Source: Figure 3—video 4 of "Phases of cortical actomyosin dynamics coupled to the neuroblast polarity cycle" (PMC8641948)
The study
The authors film neuroblasts (asymmetrically dividing neural stem cells) in brain explants from third-instar Drosophila larvae, using rapid spinning disk imaging of the whole cell volume, and ask how the cortical actin cytoskeleton relates to the polarity protein aPKC.

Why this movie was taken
It is one of the drug experiments. The explant was treated with cytochalasin D (CytoD, 50 µM, a drug that acts on actin), added 2 min before the movie begins; a companion movie uses another actin drug, latrunculin A. Left: GFP-aPKC, expressed from its own promoter. Middle: mRuby-Lifeact, a sensor of F-actin, driven by insc-GAL4 in neuroblasts and their progeny. Right: merge, aPKC green, Lifeact magenta. The caption describes a maximum intensity projection of the front hemisphere of the cell; whether these frames are a projection or a single section is not certain. Sections were 0.5 µm apart, volumes every 10–15 s. The printed clock (mm:ss) runs from 00:00 to 13:00. No scale bar. The label "CytoD added" is on the frames.

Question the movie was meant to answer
With CytoD present, what happens over time to the cortical distribution of aPKC, and to the actin signal?

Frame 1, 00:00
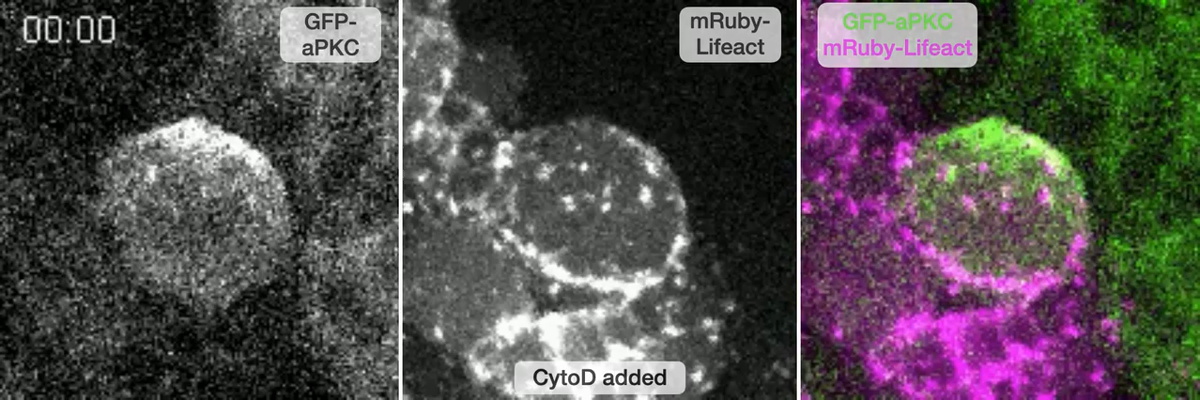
The large round cell is a neuroblast, a neural stem cell that divides asymmetrically, with smaller Lifeact-expressing cells, probably its progeny and those of its neighbours, packed on one side. In fly neuroblasts generally, aPKC is recruited to the apical cortex as mitosis begins, gathers into a cap, and drives fate determinants toward the opposite, basal pole, so that they pass to the smaller daughter. Beneath the membrane lies a meshwork of actin filaments whose turnover and contractility can move or hold cortical proteins. Cytochalasin D caps filament barbed ends and blocks their growth, so the experiment asks whether aPKC's position depends on that meshwork.

Two minutes into treatment, the neuroblast is still polarized: GFP-aPKC is concentrated in a crescent at the pole facing away from the small cells, brightest at its centre, over a diffuse cytoplasmic pool. An apical cap suggests that mitosis has begun, but no marker gives the stage. F-actin is already uneven, with scattered puncta, a thin signal under the aPKC cap and a strong band on the opposite side that follows the neuroblast's edge, where neighbouring cells may contribute. If the view is a projection of the front hemisphere, as captioned, the puncta probably lie on the cortex facing us rather than deep in the cell. They may be an early drug effect, but without a pre-drug frame this cannot be settled.

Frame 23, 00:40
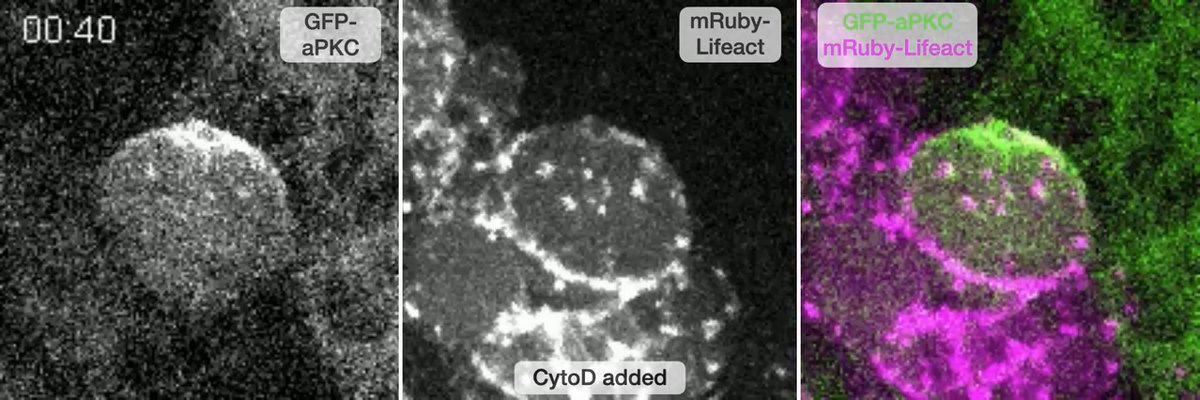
The neuroblast keeps its apical aPKC cap through these 40 seconds, so nearly three minutes of CytoD have not erased polarity. The cap stays centred on the same pole, and its inner edge looks somewhat crisper than at the start. Its thickness fluctuates from moment to moment, however, so I would not yet call this either further gathering or loss.

The F-actin puncta also persist, with most keeping nearly the same places relative to one another. Such stability would fit filaments collected into slow-moving aggregates, which cytochalasins are known to cause in other cells, and modestly favours a drug effect, but it does not prove one. The band opposite the cap remains strong, so F-actin is clearly not gone. A few faint aPKC spots overlie Lifeact puncta, either through shared clustering or signal bleed-through. The remaining actin may itself be holding the cap, because in latrunculin-treated neuroblasts, which lose their F-actin, aPKC recruited to the apical cortex spreads basally (PMC6524966). Polarity partners and lipid binding may contribute.

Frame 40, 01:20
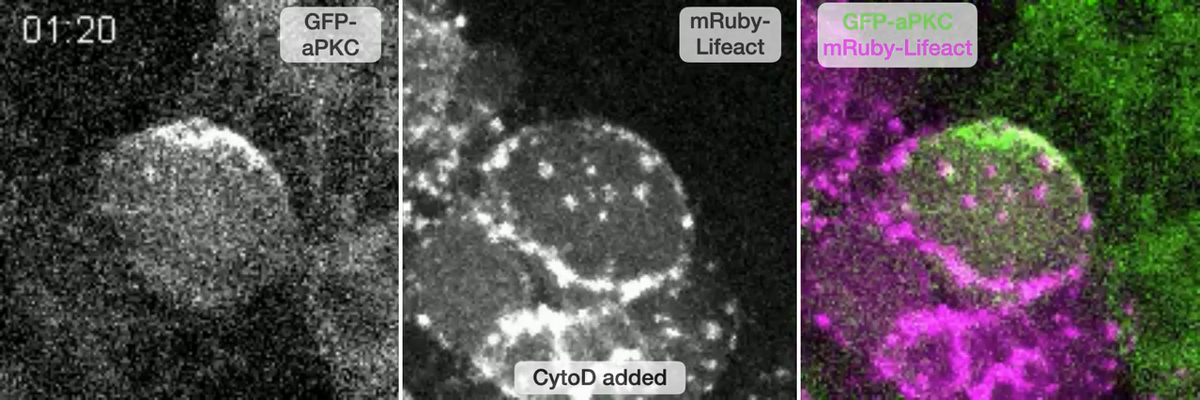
The neuroblast still holds aPKC at its apical pole about 3 min 20 s after drug addition. The crescent thickens and thins and leans slightly toward one shoulder, but it neither tightens nor spreads steadily down the sides. Maintaining the cap therefore does not, so far, require normal barbed-end growth of actin, provided the drug is already acting inside this cell.

The actin supports that proviso somewhat. In the neighbouring small cells, a lacy F-actin network coarsens into separate clumps over these 40 seconds, and the rim beside the neuroblast's cap gains more bead-like foci. Capped filaments that can no longer extend may be collapsing into aggregates, perhaps pulled together by remaining myosin activity, although small focal shifts could add to the change. Most of the neuroblast's own puncta stay in place, but the lower central one shifts basally by about 6% of the cell's diameter. That is away from the cap, so it is not the apical flow that gathers aPKC in untreated cells; slow relaxation of the cortex or a slight rotation of the cell could cause it. The band on the basal side persists, so the drug appears to be reorganizing F-actin rather than eliminating it.

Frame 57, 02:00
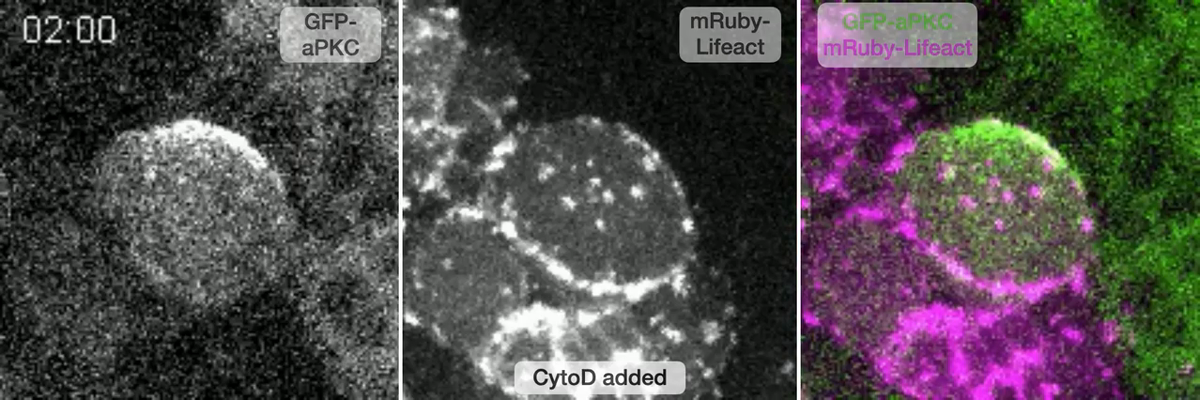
The neuroblast keeps its apical aPKC cap at four minutes of CytoD, with no lasting change in width: the crescent runs from the pole down one shoulder, brightening and thinning only within its earlier range. In untreated neuroblasts, actin-dependent movement gathers aPKC toward the pole in early mitosis. No such movement is visible here, but without a confirmed stage I cannot say the drug is blocking it.

The flanking F-actin puncta hold their places, while the upper central one moves away from the cap by about 5% of the cell's diameter and the lower one by a little more than 3%. The cortex may therefore be relaxing or rotating slightly, with a small basal drift instead of apical flow. One flanking punctum repeatedly carries more aPKC than similarly bright neighbours, which argues somewhat against simple bleed-through and for local co-clustering.

Among the small cells, F-actin clumps shift and join into streaks along cell borders, so the earlier coarsening was not a steady collapse and may partly reflect focus. The basal band persists, so substantial F-actin remains, though some may belong to neighbours.

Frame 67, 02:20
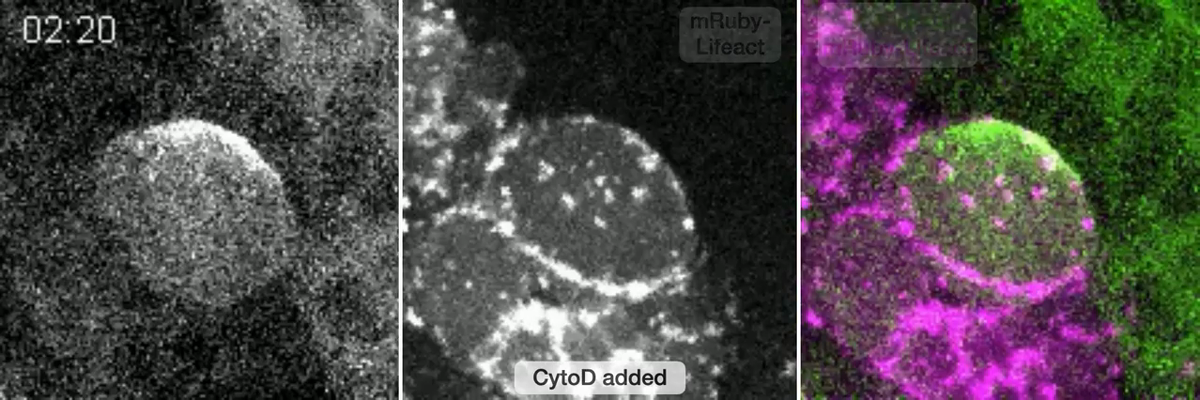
The neuroblast stays polarized through these 20 seconds, about 4 min 20 s into CytoD. Its aPKC crescent still spans the apical pole and one shoulder, with changes no larger than its usual flicker and no aPKC build-up at the basal cortex. Any loss of cap protein must therefore be slow or balanced by recruitment from the cytoplasm.

The neuroblast's F-actin puncta keep their spacing and change only slightly in shape, so neither they nor the cap shows directed movement toward the pole. In the small cells on the basal side, by contrast, curved F-actin borders look more broken into clumps, and the large cell adjoining the basal band shows several small foci. Similar foci in more than one cell fit a general CytoD effect, probably capped filaments gathering into aggregates, though a focal shift could also bring foci into view. The basal band itself remains continuous.

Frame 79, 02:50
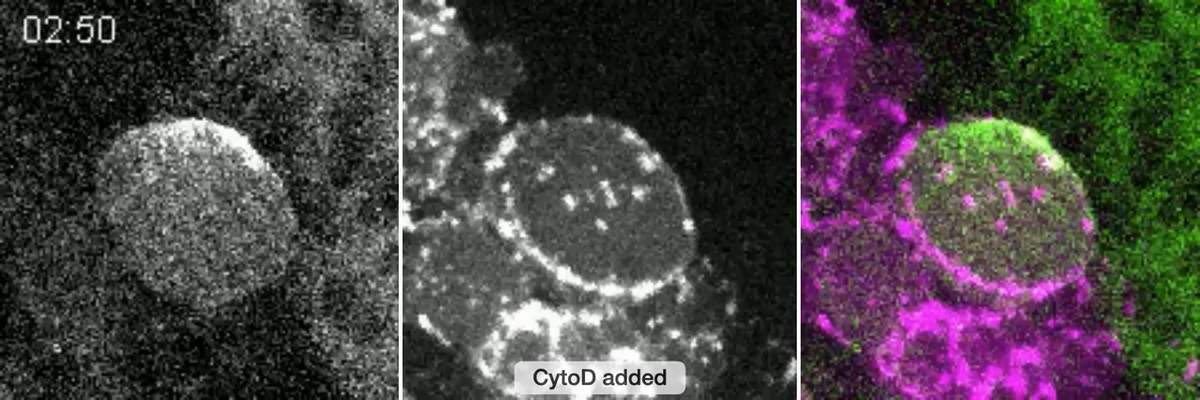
The neuroblast keeps its apical aPKC cap nearly five minutes into CytoD, while the actin around it becomes more fragmented. The crescent still runs from the pole along the same shoulder, with no steady spreading or tightening, and aPKC does not accumulate basally. The cell's F-actin puncta also hold their positions, apart from two central ones that nearly merge into a short bar, so there is still no sign of directed flow toward the pole.

The basal F-actin band, continuous at 02:20, now looks more beaded and follows a rounder contour around the neuroblast. That curvature suggests at least part of it is the neuroblast's own cortex. The arc bordering the large adjoining cell also fades and breaks into foci, mostly in the last 10–20 seconds. Capped filaments are probably gathering into clumps as the connecting meshwork thins, though a small focal shift could change both the contour and the arc. The cap's persistence suggests that short-term aPKC retention tolerates this reorganization.

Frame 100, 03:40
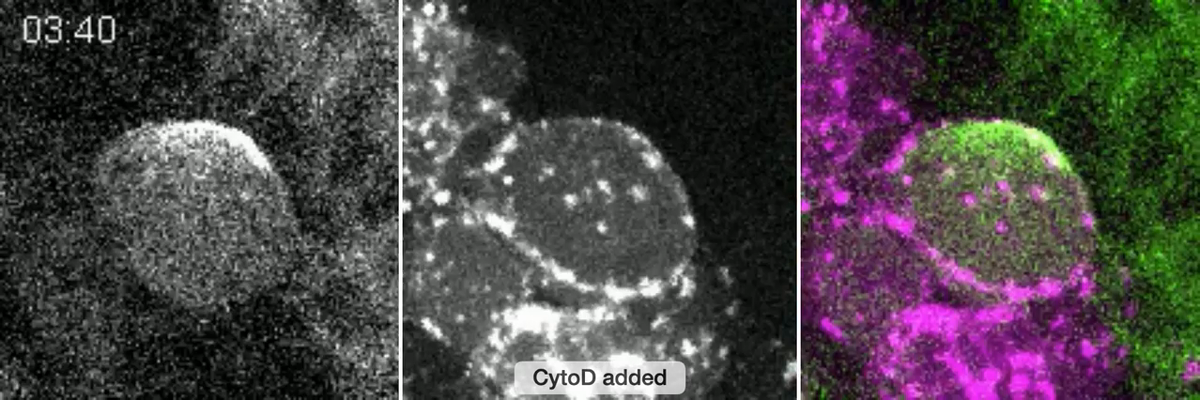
The neuroblast still holds its apical aPKC cap 5 min 40 s into CytoD, while actin borders around it continue to break up. The crescent dims near 03:00 and recovers by 03:10, so this is flicker rather than loss. It shows no steady tightening or spreading and no basal build-up. The neuroblast's F-actin puncta keep their arrangement, again without flow toward the pole.

The border between the small cells and the large adjoining cell, a nearly continuous F-actin line at 02:50, separates into isolated foci by about 03:20 and stays that way. This fits filaments collecting into aggregates without the growth needed to rebuild the connecting meshwork.

The basal band flattens between 03:20 and 03:40 on the side facing the large cell, and the beads linking it to the rim beside the cap are lost. The cortex may be yielding as its actin thins, but a focal shift is equally plausible, so the rounder contour noted at 02:50 is weak evidence that this band belongs to the neuroblast.

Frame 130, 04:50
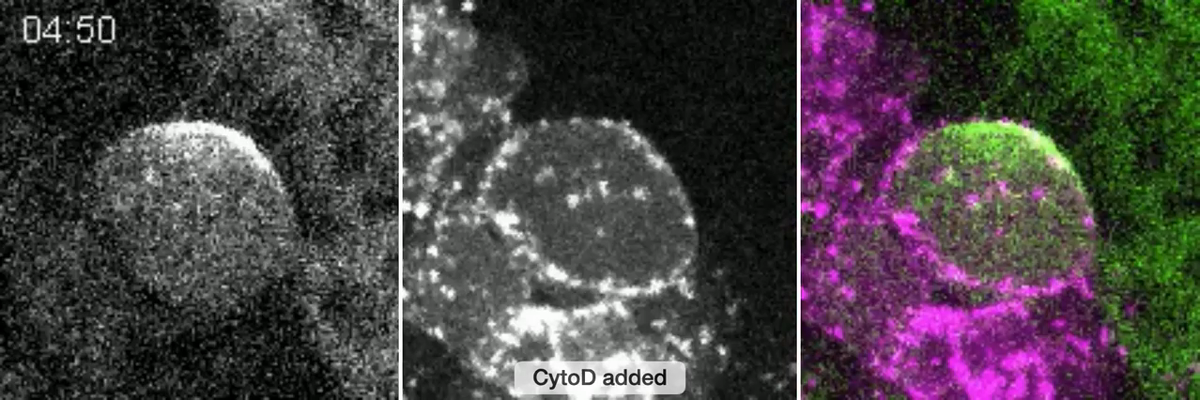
The neuroblast stays polarized nearly seven minutes into CytoD while its basal and lateral F-actin breaks into beads. The aPKC crescent keeps to the apical pole and the same shoulder. It looks thinner at 04:50 than at 04:00, but that is within its usual flicker, and no aPKC builds up basally.

The cell's basal and lateral outline, flat at 03:40, rounds out again from about 04:00 to 04:20, and a string of F-actin foci now links the basal band to the rim beside the cap. The flattening and lost beads were therefore reversible. The nearly closed ring, set apart from the basal neighbour by a dark cleft, also makes the band more likely to include the neuroblast's own cortex. Returning tension or pressure could round the cell, as could a focal shift.

F-actin beneath the cap does not thin with the rest; it is slightly stronger than in the first minutes, so the apical cortex still has actin that could anchor aPKC. The cortical puncta hold position, though the lowest fades, so the cap is being kept without visible actin flow.

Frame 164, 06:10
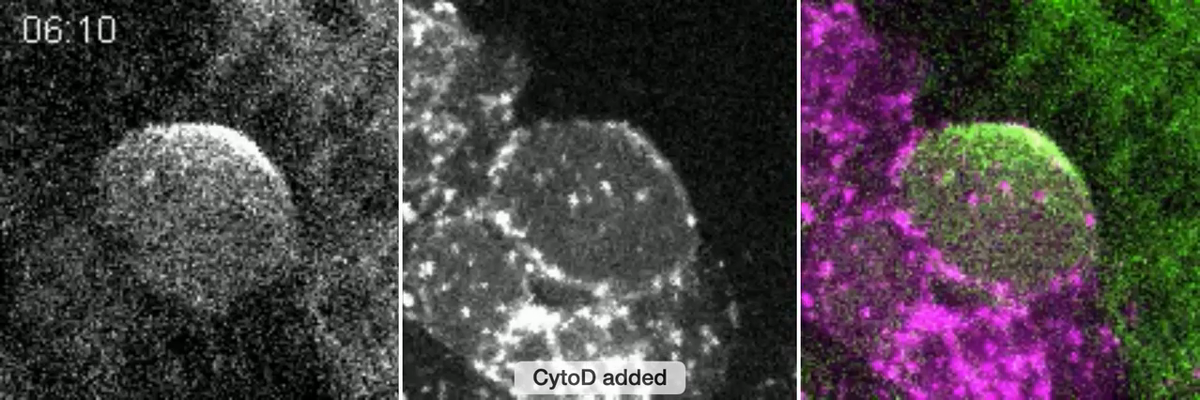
The neuroblast's basal F-actin is thinning as well as breaking into beads, yet its aPKC cap remains just over eight minutes into CytoD. The rim was a nearly closed string of foci at 04:50. From about 05:30 its basal stretch dims to a faint line, its excess over the cytoplasm falling by about half within a minute, and by 05:40 a gap separates the rim beside the cap from the band facing the large adjoining cell. That gap persists to 06:10, when the band also begins to split. Filaments lost to turnover are probably not being replaced while their barbed ends are capped. The cytoplasmic Lifeact signal and the bright clump in the basal neighbours change little, so bleaching alone is unlikely, but an earlier break reversed, and focus could contribute.

The basal neighbours' facing border also fragments, consistent with a tissue-wide drug effect. The aPKC crescent flickers in thickness but does not spread basally, and the cortical puncta stay in place. F-actin directly under the cap is still at full strength, so this shows only that the cap does not need a closed actin rim around the whole cell; it does not show that the cap can do without the actin beneath it.

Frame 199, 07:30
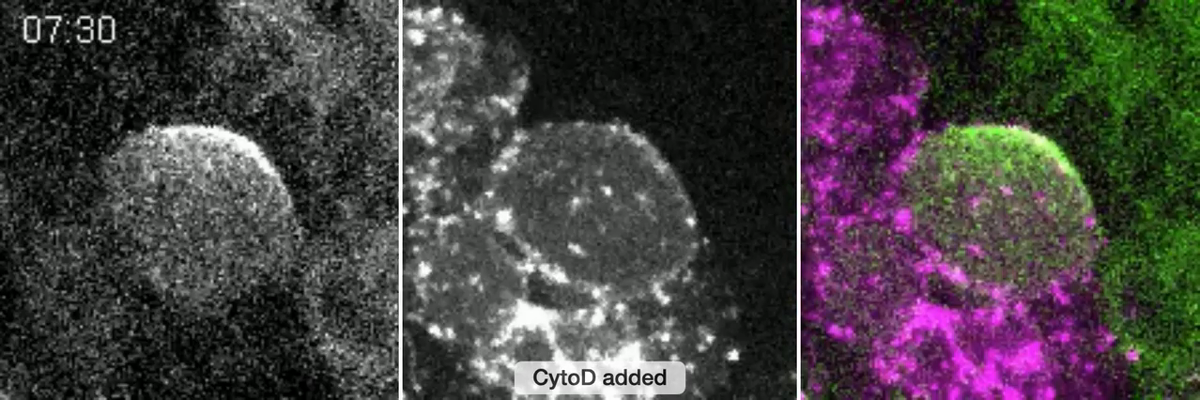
The neuroblast keeps its apical aPKC cap about nine and a half minutes into CytoD, while the actin between it and the large adjoining cell comes apart. At 06:10 this band is still mostly one beaded line. It frays into strands around 06:30–06:50, and by 07:00 most of its middle is gone, leaving a bright clump at the cell junction and a short bar near the basal cleft. By 07:30 a narrow dark gap lies between them. Capped filaments are probably condensing into clumps that no longer bridge the contact, and the two cell surfaces may be separating as their cortices weaken. A focal shift could widen the gap, but its stepwise appearance favours real disassembly.

The neuroblast's basal rim stays faint and patchy, so its thinning has not reversed. The row of cortical puncta holds position but dims by 07:30, when a lower focus becomes visible, so there is still no directed flow. The aPKC crescent does not spread basally, and its shoulder arm is slowly brightening against the cytoplasm rather than fading. The actin under that arm is still present, so the cap may be held by this surviving apical cortex even though the basal meshwork has gone to pieces.

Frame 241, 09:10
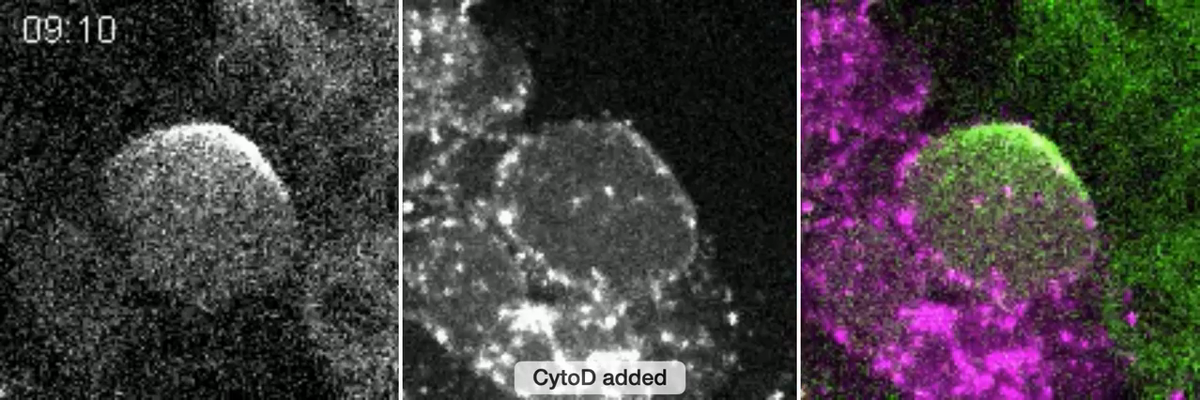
The neuroblast still holds its apical aPKC cap just over 11 minutes into CytoD, even as F-actin under the cap starts to thin. Rim Lifeact at the pole begins to fall from about 08:00, having kept its strength while the basal rim decayed. The cap neither contracts toward the pole nor spreads to the basal cortex, but its shoulder arm is brighter than in the early minutes. Untreated neuroblasts gather the cap within a few minutes around nuclear envelope breakdown and disperse it in anaphase, and both movements need the actin cytoskeleton (PMC6524966). Neither happens here, as expected if CytoD stalls actin dynamics. The cell also shows no furrow, although its stage is still unknown.

The actin facing the large neighbour stays as clumps and short bars. The dark gap between the cells narrows by 08:20 and reopens thinly by 09:10, with small foci again linking the clumps, so lasting separation of the surfaces looks unlikely. The central puncta barely move, though a faint F-actin strand trails basally from the one nearest the shoulder at about 07:40–08:50. By 09:10 the apical shoulder looks straighter, perhaps because a weakened cortex rounds the cell less effectively, but this change is small.

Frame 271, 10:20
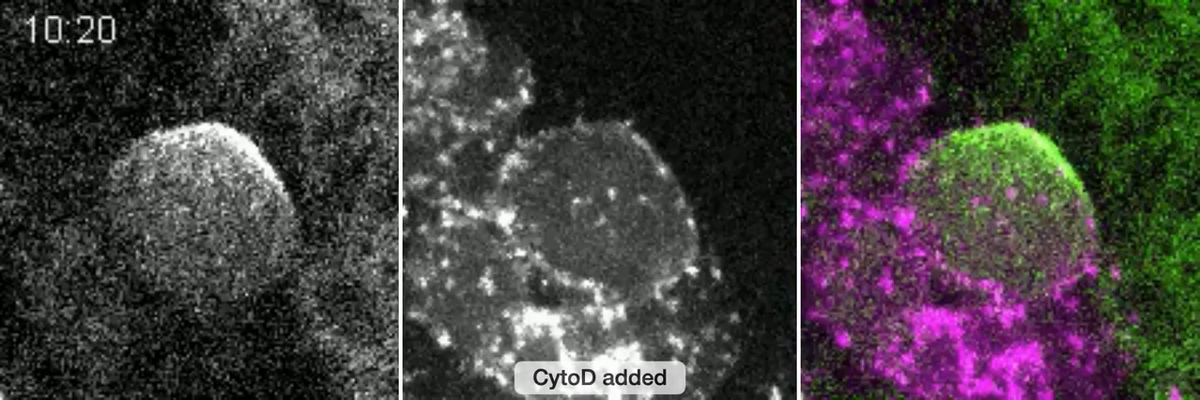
The neuroblast remains polarized more than 12 minutes into CytoD, although little of its cortical F-actin is still continuous. The aPKC crescent keeps to the pole and the same shoulder, with no basal build-up. The diffuse aPKC signal stays higher in the apical half, which in a front-hemisphere projection probably includes cap seen face-on. F-actin under the cap keeps thinning, so retention now coincides with a depleted apical cortex as well as a depleted basal one. The faint actin that remains may still be enough to anchor aPKC, since latrunculin, which removes F-actin more fully, lets aPKC spread to the basal cortex (PMC6524966). Polarity-partner and membrane binding may also help. The cell's unknown stage still limits any inference from the absence of flow.

The F-actin facing the large neighbour is reduced mainly to a clump at the cell junction, with weak, shifting foci toward the basal side. Basally, a thin beaded arc follows the neuroblast's edge, separated from the bright neighbouring actin by a cleft that is clearer at 10:20. This supports assigning the arc to the neuroblast and suggests that its cortex is depleted rather than actin-free. The central puncta hold position among a few fainter foci, again without directed flow. The straighter shoulder does not progress, so it is weak evidence of cortical softening.

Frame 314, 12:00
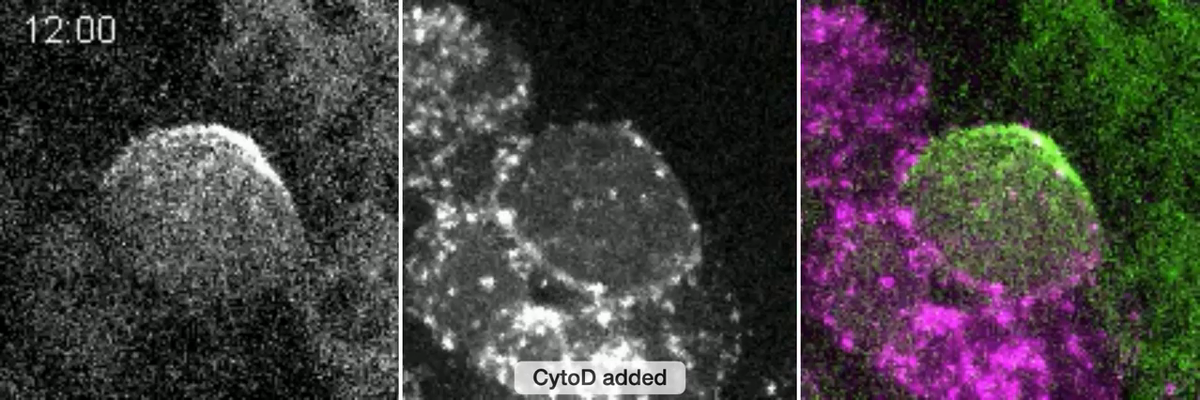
The neuroblast keeps its apical aPKC cap 14 minutes into CytoD, even as its shape and residual cortical actin shift. The crescent still spans the pole and the same shoulder, with no basal build-up, but it is becoming lopsided: the shoulder arm stays bright while the flank on the other side of the pole starts to weaken.

The cell's residual F-actin changes in opposite ways at its two ends. The basal rim, a faint beaded arc at 10:20, reads as more continuous from about 11:20 and stays so at 12:00, while the rim beneath the cap keeps thinning, until it is only slightly brighter than the cytoplasm at the pole. Remaining filaments may be redistributing along the membrane, or focus may now favour the basal edge. aPKC therefore stays where visible F-actin has become sparse, but a thin layer remains, and retention cannot be called actin-independent.

The shoulder under the cap straightens from 10:50 to 11:40, giving the cell an angular outline, then partly rounds by 12:00. Uneven, weakened cortical tension could do this, as could pressure from neighbours. The central puncta fade largely in place, without flow toward the pole, and no furrow forms.

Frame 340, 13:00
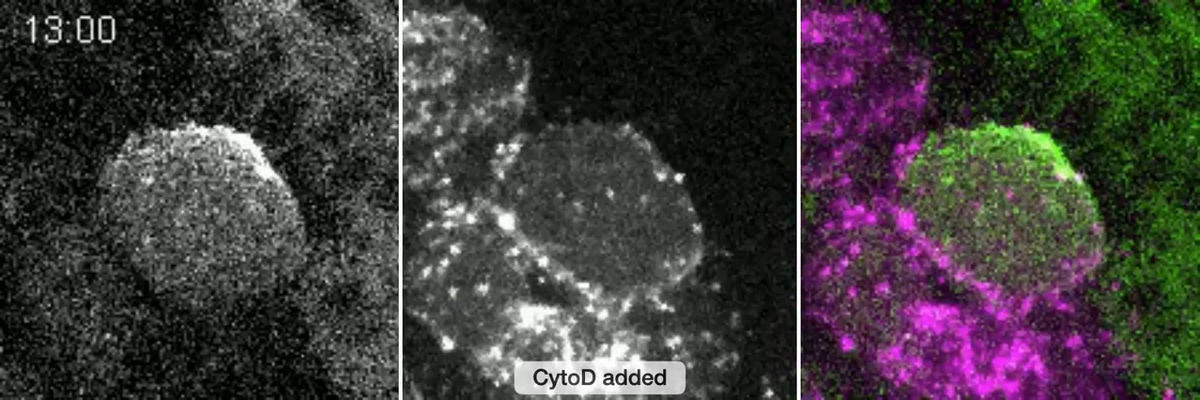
The neuroblast ends the movie still polarized, 15 minutes into CytoD. Its aPKC crescent becomes more ragged and lopsided: the flank beyond the pole dims further, while the shoulder arm stays bright. Two F-actin foci stand out at the angular corner of that shoulder from about 12:10, and aPKC is bright beside them, so remaining filaments may be gathering at the cap's edge as the rim between thins. Small aPKC spots seen away from the cap from 12:30 lie at sites that already carried aPKC beside F-actin puncta in the first minutes, so they are probably long-lived cortical clusters rather than protein newly leaving the membrane. No basal cap forms.

The cell also becomes more angular. The cortex facing the large neighbour flattens as the dark cleft beside it widens, while its F-actin remains a thin beaded line. Weakened cortical tension is a plausible cause, though similar flattening reversed earlier.

The central F-actin puncta again show no flow toward the pole. Overall, CytoD fragments and depletes the actin without abolishing it, and aPKC stays asymmetric. This fits a cortex whose dynamics are stalled but whose residual filaments still help hold aPKC apically, although partner and membrane binding could contribute and the unknown mitotic stage limits that conclusion.

